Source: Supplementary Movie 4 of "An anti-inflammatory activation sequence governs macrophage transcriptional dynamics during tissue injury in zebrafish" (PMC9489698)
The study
The authors use the antibiotic neomycin to kill the sensory hair cells of neuromasts, the small lateral line organs in the skin of 5-day-old zebrafish larvae. They study the behaviour and gene expression of macrophages over the following hours with live imaging and single-cell RNA sequencing.

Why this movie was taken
It is part of the basic description of macrophage behaviour after neomycin. The living, anaesthetised larva is Tg(mpeg:GFP; she:lckmScarletI): macrophages are cyan and neuromast cells are red (lck-mScarletI). Hair cells have no separate colour. Single panel; each frame is a maximum projection of a 30 µm confocal z-stack, one every 5 min for 7 h. The printed clock runs from 00:00 to 07:00 (hours:minutes). The methods say time-lapses began 10 min after neomycin was added; whether that holds exactly for this movie is unsure. No scale bar is visible in the first and last frames.

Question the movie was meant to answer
Where are the macrophages relative to the neuromast, and how do their position, movement and shape change, if at all, during the 7 h after neomycin treatment?

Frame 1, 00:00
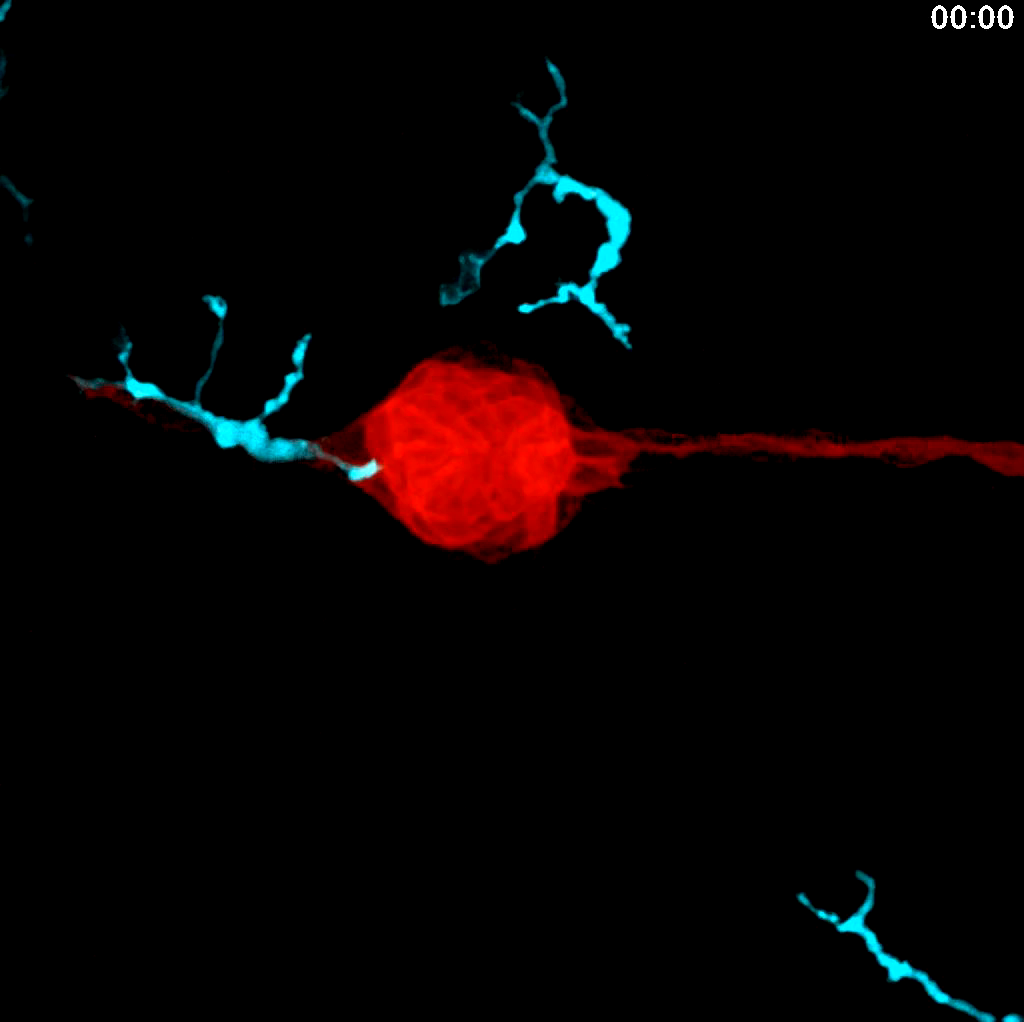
The system is a neuromast, a skin sense organ in which mechanosensory hair cells sit in a rosette of support cells ringed by mantle cells. Membrane-targeted lck-mScarletI outlines the organ as a compact, intact cluster, and thin strands on either side are probably interneuromast cells, which link neighbouring organs along the lateral line. In other work, neomycin enters hair cells largely through their mechanotransduction channels and kills many within the first hour, while most support cells survive and regenerate the lost cells. Skin macrophages normally survey tissue with motile processes and clear dying cells, so the movie asks whether this local death draws them in and changes their behaviour.

At clock zero the mpeg:GFP macrophages still look like surveying cells, with slender bodies and long branches. One lies along the strand and reaches the edge of the organ with its tip; a second arches nearby with several arms, some pointing toward the organ but separated from it by a gap. A third is far away, and fragments of others enter the field. No macrophage body is inside the organ. The tip's overlap may be contact or only superposition in the projection. Hair cells have no colour of their own, so this frame cannot show whether they are already dying, and the early reach could predate the injury.

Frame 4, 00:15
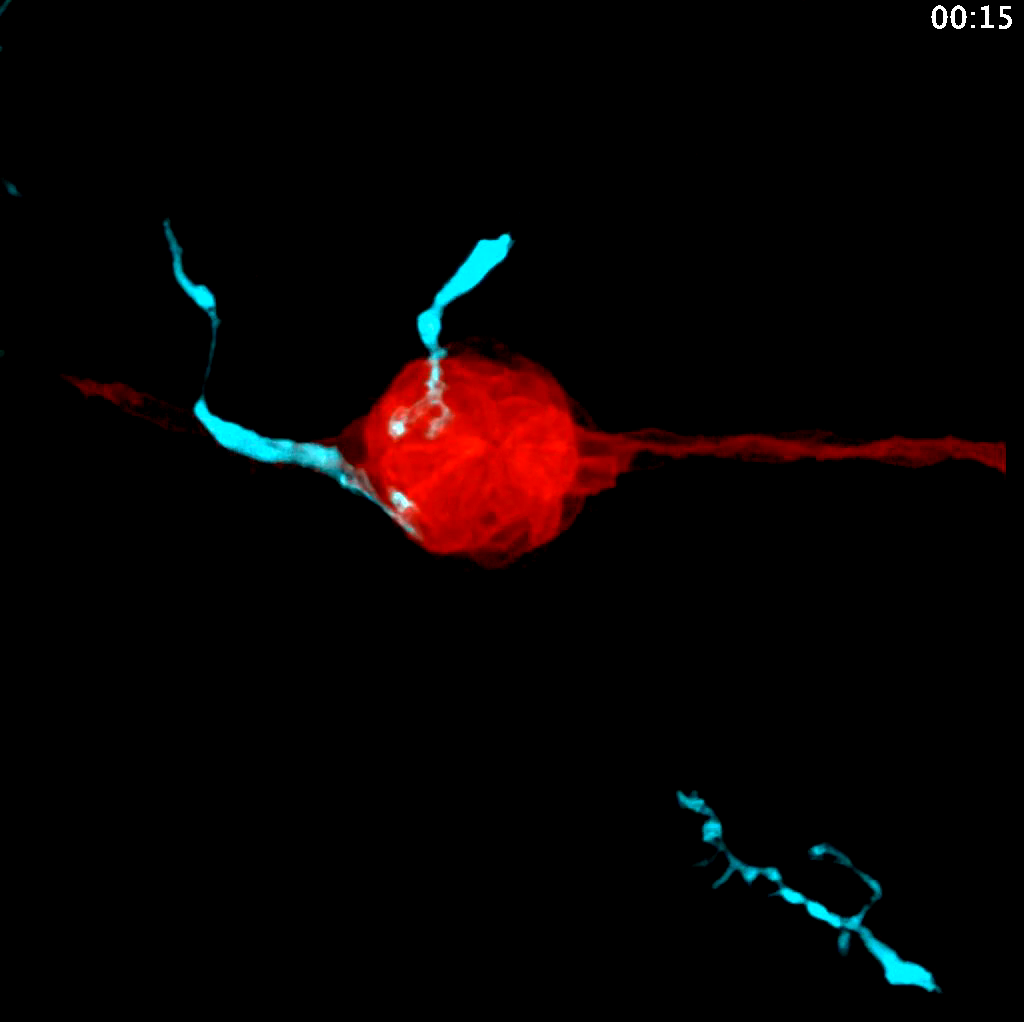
The macrophages switch from surveying to directed approach, and the change comes abruptly. The strand macrophage first withdraws the tip that touched the organ at clock zero, so that early reach was a transient probe. The arching macrophage meanwhile pulls in its side arms and extends one arm toward the neuromast. Then, between 00:10 and 00:15, both send processes over the organ from different sides. The arching cell is now polarised, with a thick body trailing behind a forked, looped tip; the strand cell has thickened and slides along the organ's flank. The distant macrophage also extends a long beaded process toward the organ, and its body follows.

Near-simultaneous arrival from separate directions suggests a shared cue from the neuromast, probably dying hair cells, though the signal itself is invisible here. The loops could be phagocytic cups or just exploratory ruffles, and the projection cannot prove they are inside. The lck-mScarletI-labelled organ remains largely intact, so recruitment precedes any obvious collapse.

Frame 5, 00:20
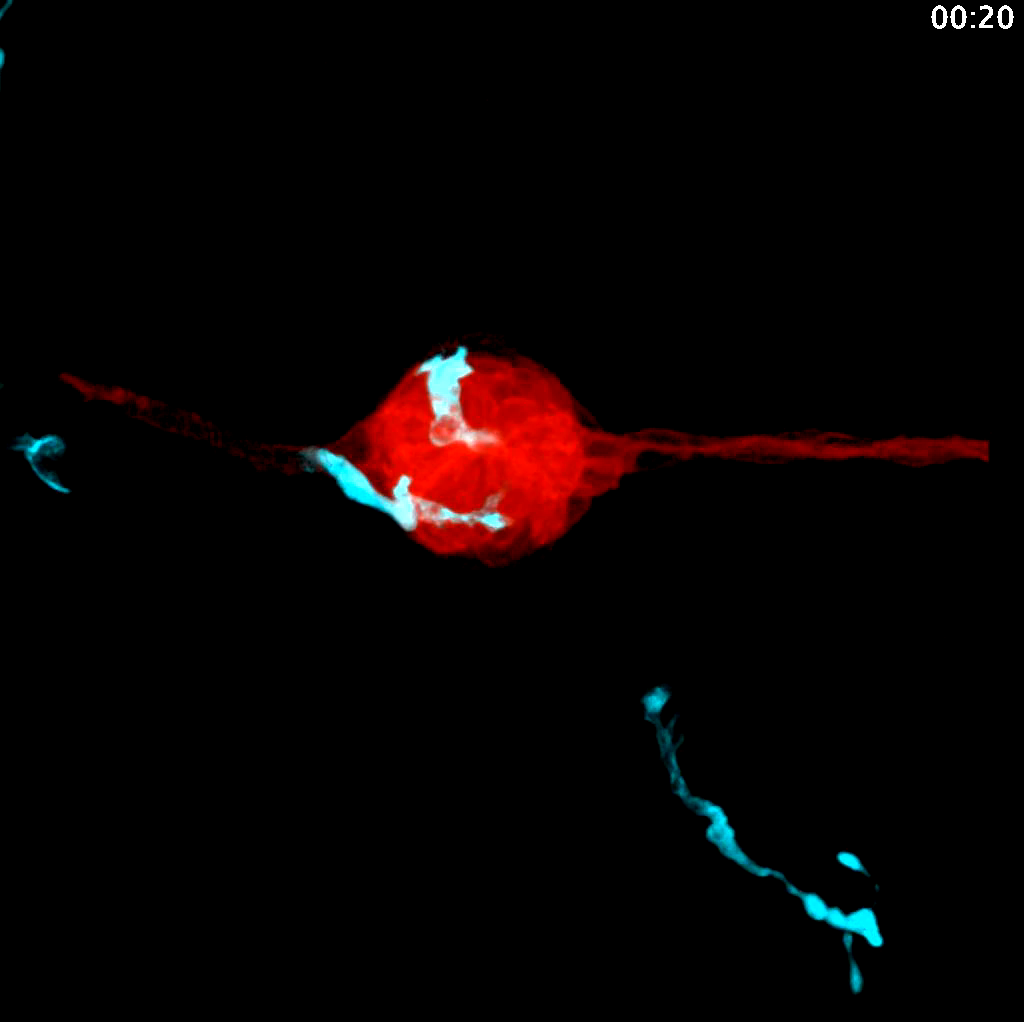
The two nearest macrophages go from probing to invading: within five minutes they pull their bodies in behind the processes they had sent ahead. The arching cell's thick trailing body, outside the organ at 00:15, now lies over it, and its front reaches close to the rosette centre. The strand cell has withdrawn its long rear process and shortened, while its front branches spread across the organ. Retracting the rear while the front advances is typical of directed migration, probably driven by actomyosin contraction.

The arching cell's forked tip has become a closed ring around a rounded object, roughly cell-sized compared with the organ. This strengthens the phagocytic-cup reading, with a dying hair cell or fragment as the likely target, but the mScarletI signal within the ring could come from organ cells above or below it.

The distant macrophage keeps advancing, with both tip and rear nearer the neuromast, so the attraction extends well beyond the organ. The organ's outline remains intact, but hair cells have no colour of their own, so this outline cannot tell how many of them are dying.

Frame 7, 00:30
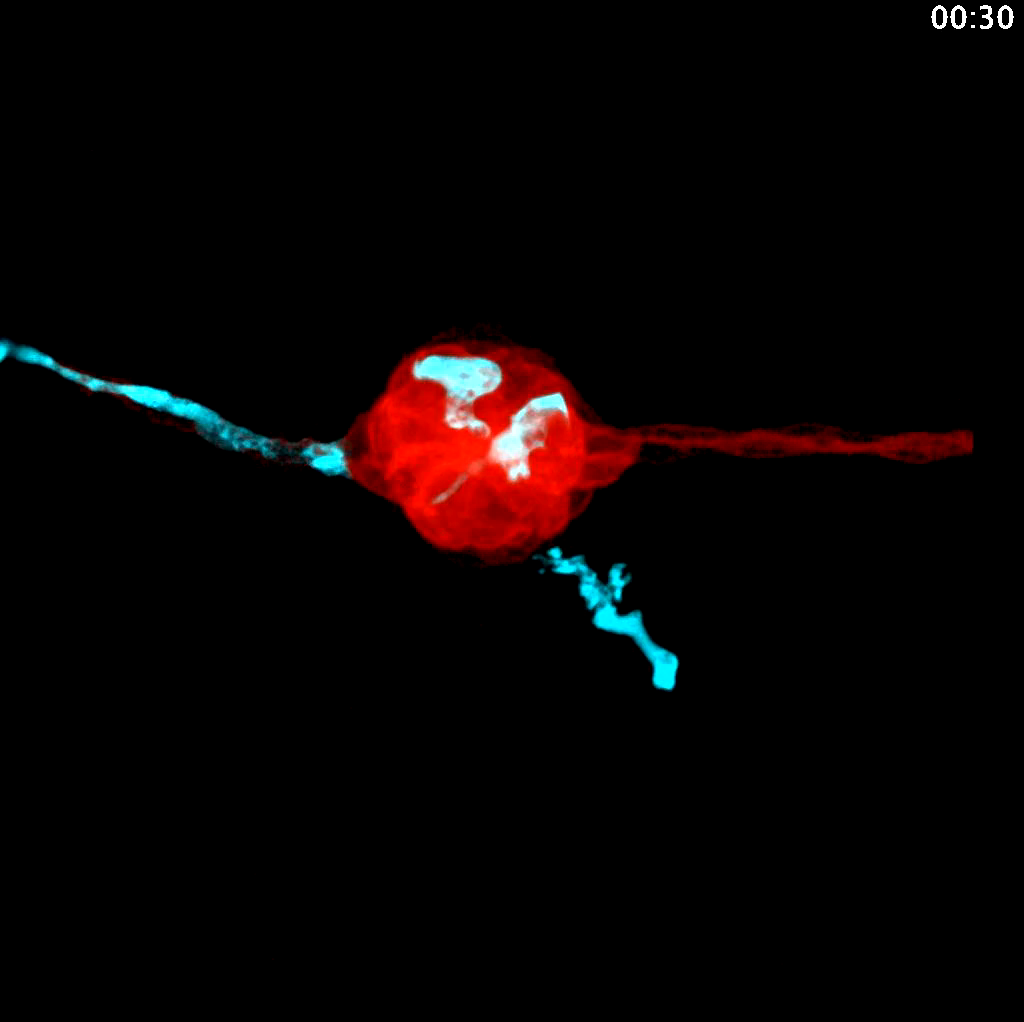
Recruitment widens while the first two macrophages become fully committed to the organ. The strand cell's bulk, still on the flank at 00:25, is gone from there by 00:30, and two macrophage bodies now overlie the rosette. One trails a thin tail toward that flank, so the strand cell has probably crossed the centre, although the two could have swapped places unseen between frames.

The distant macrophage moves in two steps: its front branches near the organ while the rear lags, then the rear is pulled forward by more than an organ diameter in five minutes, bringing the branched front to the margin. A fourth macrophage, probably the one that appeared in the skin beside the strand at 00:20 to 00:25, stretches along the same interneuromast strand the first strand cell had occupied and reaches the organ's edge, perhaps using the strand as a track.

The arching cell's ring was gone by 00:25 as the cell rounded up, which weakens the phagocytic-cup reading: the target may have been released, or never engulfed. Small dark spots in the upper macrophage could be vacuoles, but prove no uptake. The organ remains intact.

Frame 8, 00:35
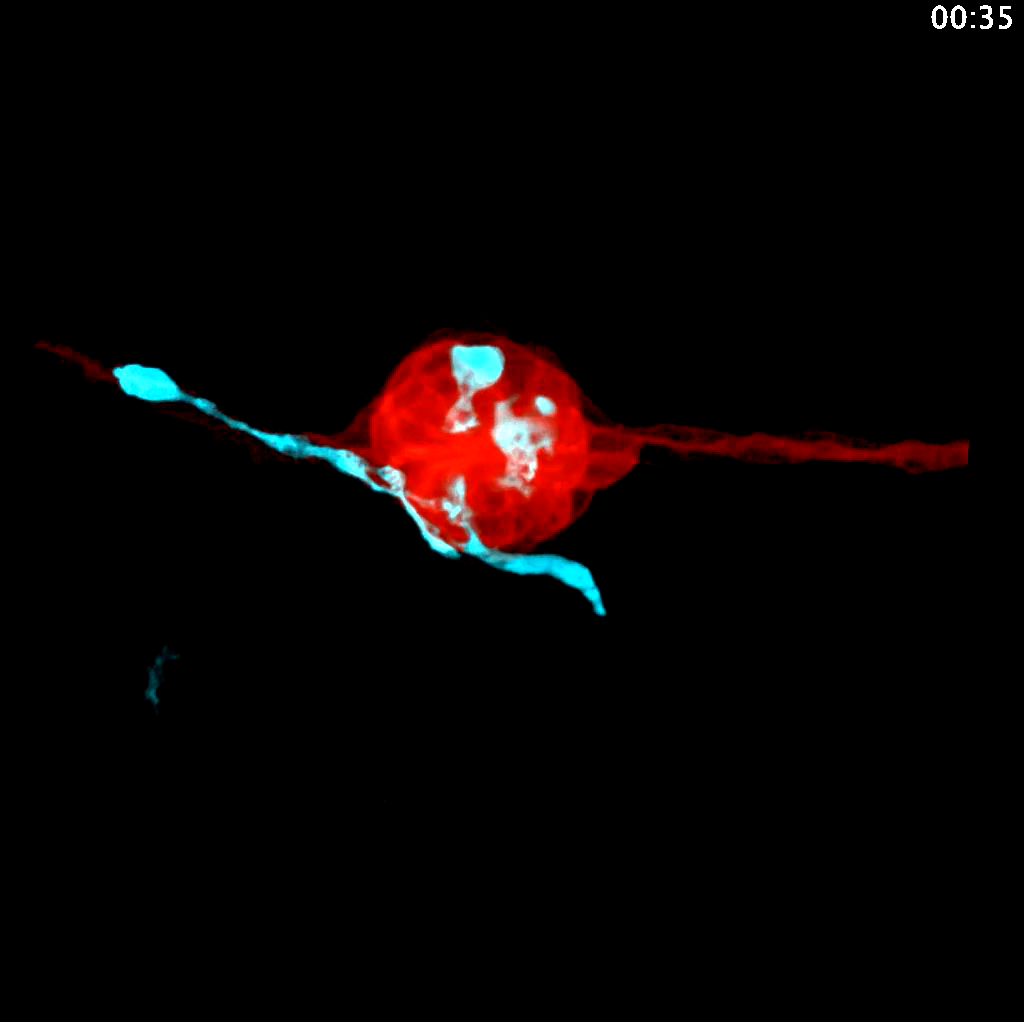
The second pair of macrophages now reaches over the organ's rim with processes, while the first pair stays and remodels inside the organ's outline. The cell from the distant skin had reached the margin at 00:30, but it does not go straight in. It skirts the organ's edge, pulls its rear up, and sends a process inward farther round. The interneuromast-strand cell arrives at the same stretch of margin and splits its front, with one branch following the rim and a finer one crossing the organ. Its rounded rear has come into view with bare strand behind it, which supports the strand as a track. Their shared contact region could be a gap between mantle cells or a local source of signal, but the tips overlap too closely to assign every branch.

Of the two resident cells, one rounds its body while keeping a stalk toward the centre. The other withdraws its thin tail and becomes ragged and perforated, beside a separate round GFP-positive blob. The holes may be phagosomes or gaps between ruffles, and the blob may still be connected by a process too thin to see. Uptake therefore remains unproven, and the organ still looks intact.

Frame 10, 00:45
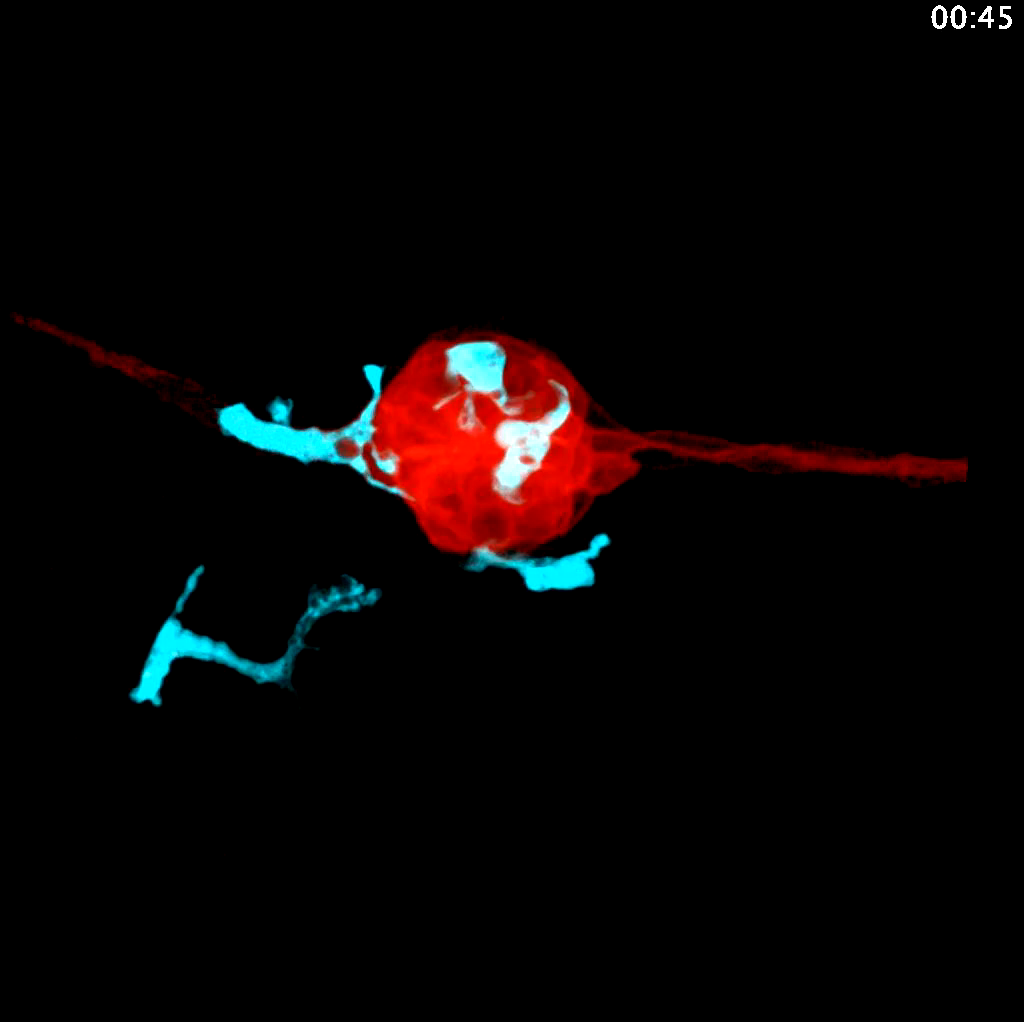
The second pair of macrophages does not settle inside: both probe the organ and pull back to its rim. By 00:40 the strand cell has drawn its rear forward and spread cup-like loops over the rosette. Five minutes later those are gone, and its thickened body sits where the strand joins the organ, its front branching around the margin. A round mScarletI-positive object lies within that front. It could be engulfed organ material, but also strand or organ tissue seen through a gap. The skirting cell likewise shortens against the edge.

The first pair stays. One fans fine processes toward the centre; the other becomes a compact, perforated body whose new arm reaches where the separate blob lay, so the blob was probably part of that cell.

A fifth macrophage emerges in the skin nearby, probably rising into the imaged depth, and extends a frilled process toward the organ. Recruitment therefore continues, while the organ's outline holds.

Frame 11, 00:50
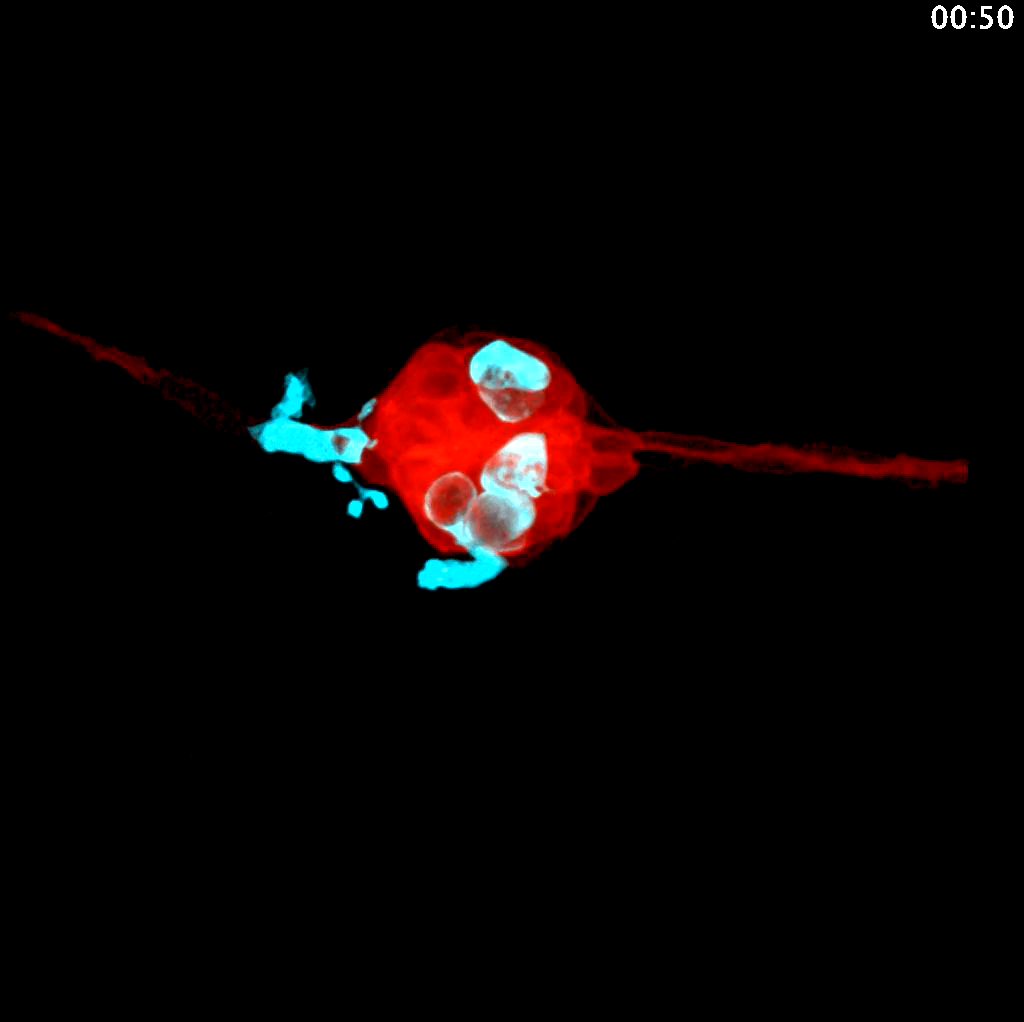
The macrophages appear to shift from probing to engulfing: within five minutes, smooth, rounded compartments form in cells on different sides of the organ. The upper resident retracts its fine processes, and its cytoplasm becomes a cap over a large, dim sphere. The other resident also rounds up, its interior mottled. At the lower margin, a macrophage with its tail still outside bears two spheres in thin mpeg:GFP shells. It could be the skirting cell reoriented or the fifth macrophage pulled inward; only one now remains clearly visible there.

This is the strongest sign of phagocytosis so far, since shells around roughly cell-sized contents fit cups closing around dying hair cells, with actin probably driving the wrapping. Open cups or large fluid-filled vacuoles remain possible, so persistence matters: the earlier ring vanished within minutes.

The strand cell shortens but keeps its inclusion, which stays nearly stationary. The organ's outline holds, although it cannot show how many hair cells have been lost, because they carry no label of their own.

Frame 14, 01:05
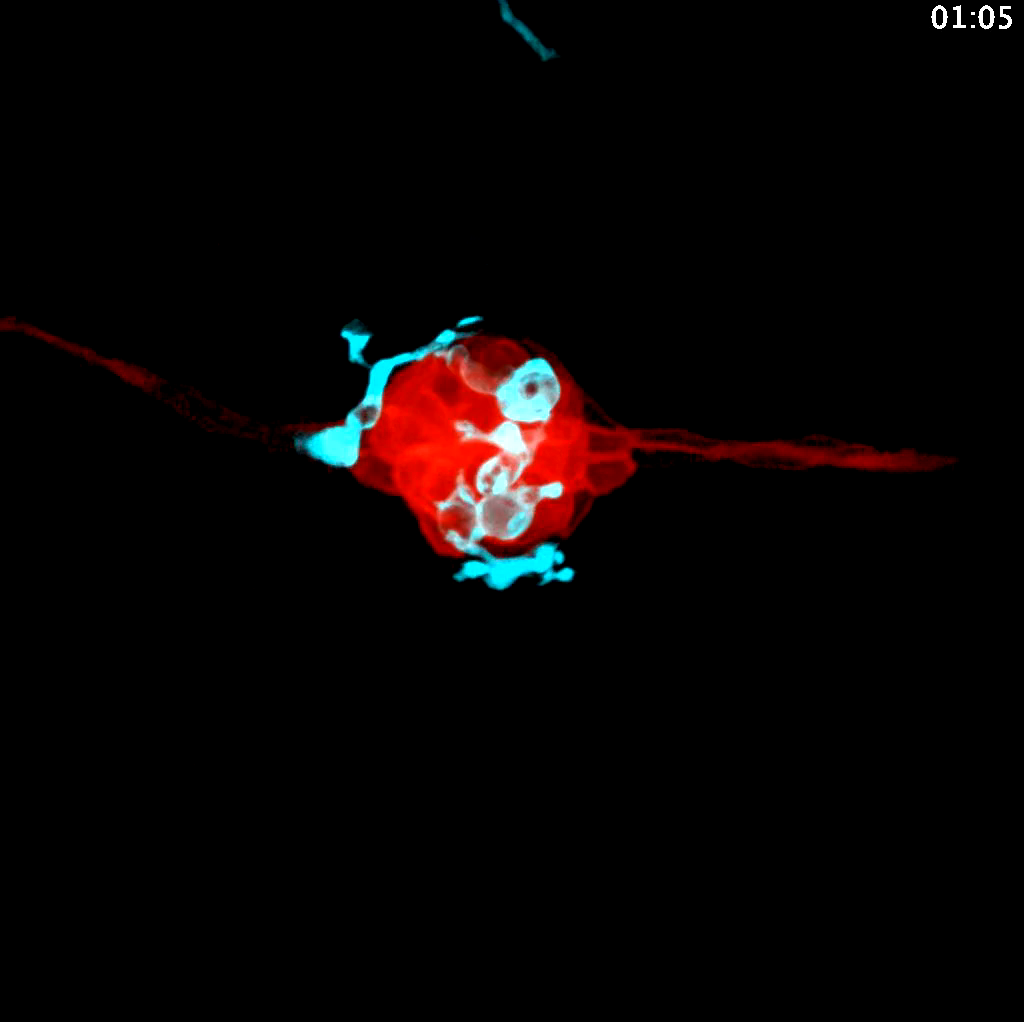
The macrophages now hold some of their rounded compartments while resuming probing with the rest of the cell. At the lower margin, the larger mpeg:GFP-shelled sphere stays in place throughout these 15 minutes, which favours a held target over a passing ruffle, although a fluid vacuole remains possible. Its smaller neighbour's shell becomes faint and irregular, so that cup may have reopened. The cell's thick part stays outside, joined by a thin neck, and turns lobed.

The upper resident's large dim sphere is gone by 00:55, when the cell is compact with small dark holes; the target may have been drawn in and condensed, or released. By 01:05 a thin cup spreads from it over neighbouring tissue, while the middle resident branches toward the centre.

The strand macrophage sends an arm around the rim. At 01:00 it shows two inclusions, and at 01:05 only the one in the arm, so its original inclusion cannot be followed with certainty. Another macrophage extends a process from distant skin, and the organ's outline persists.

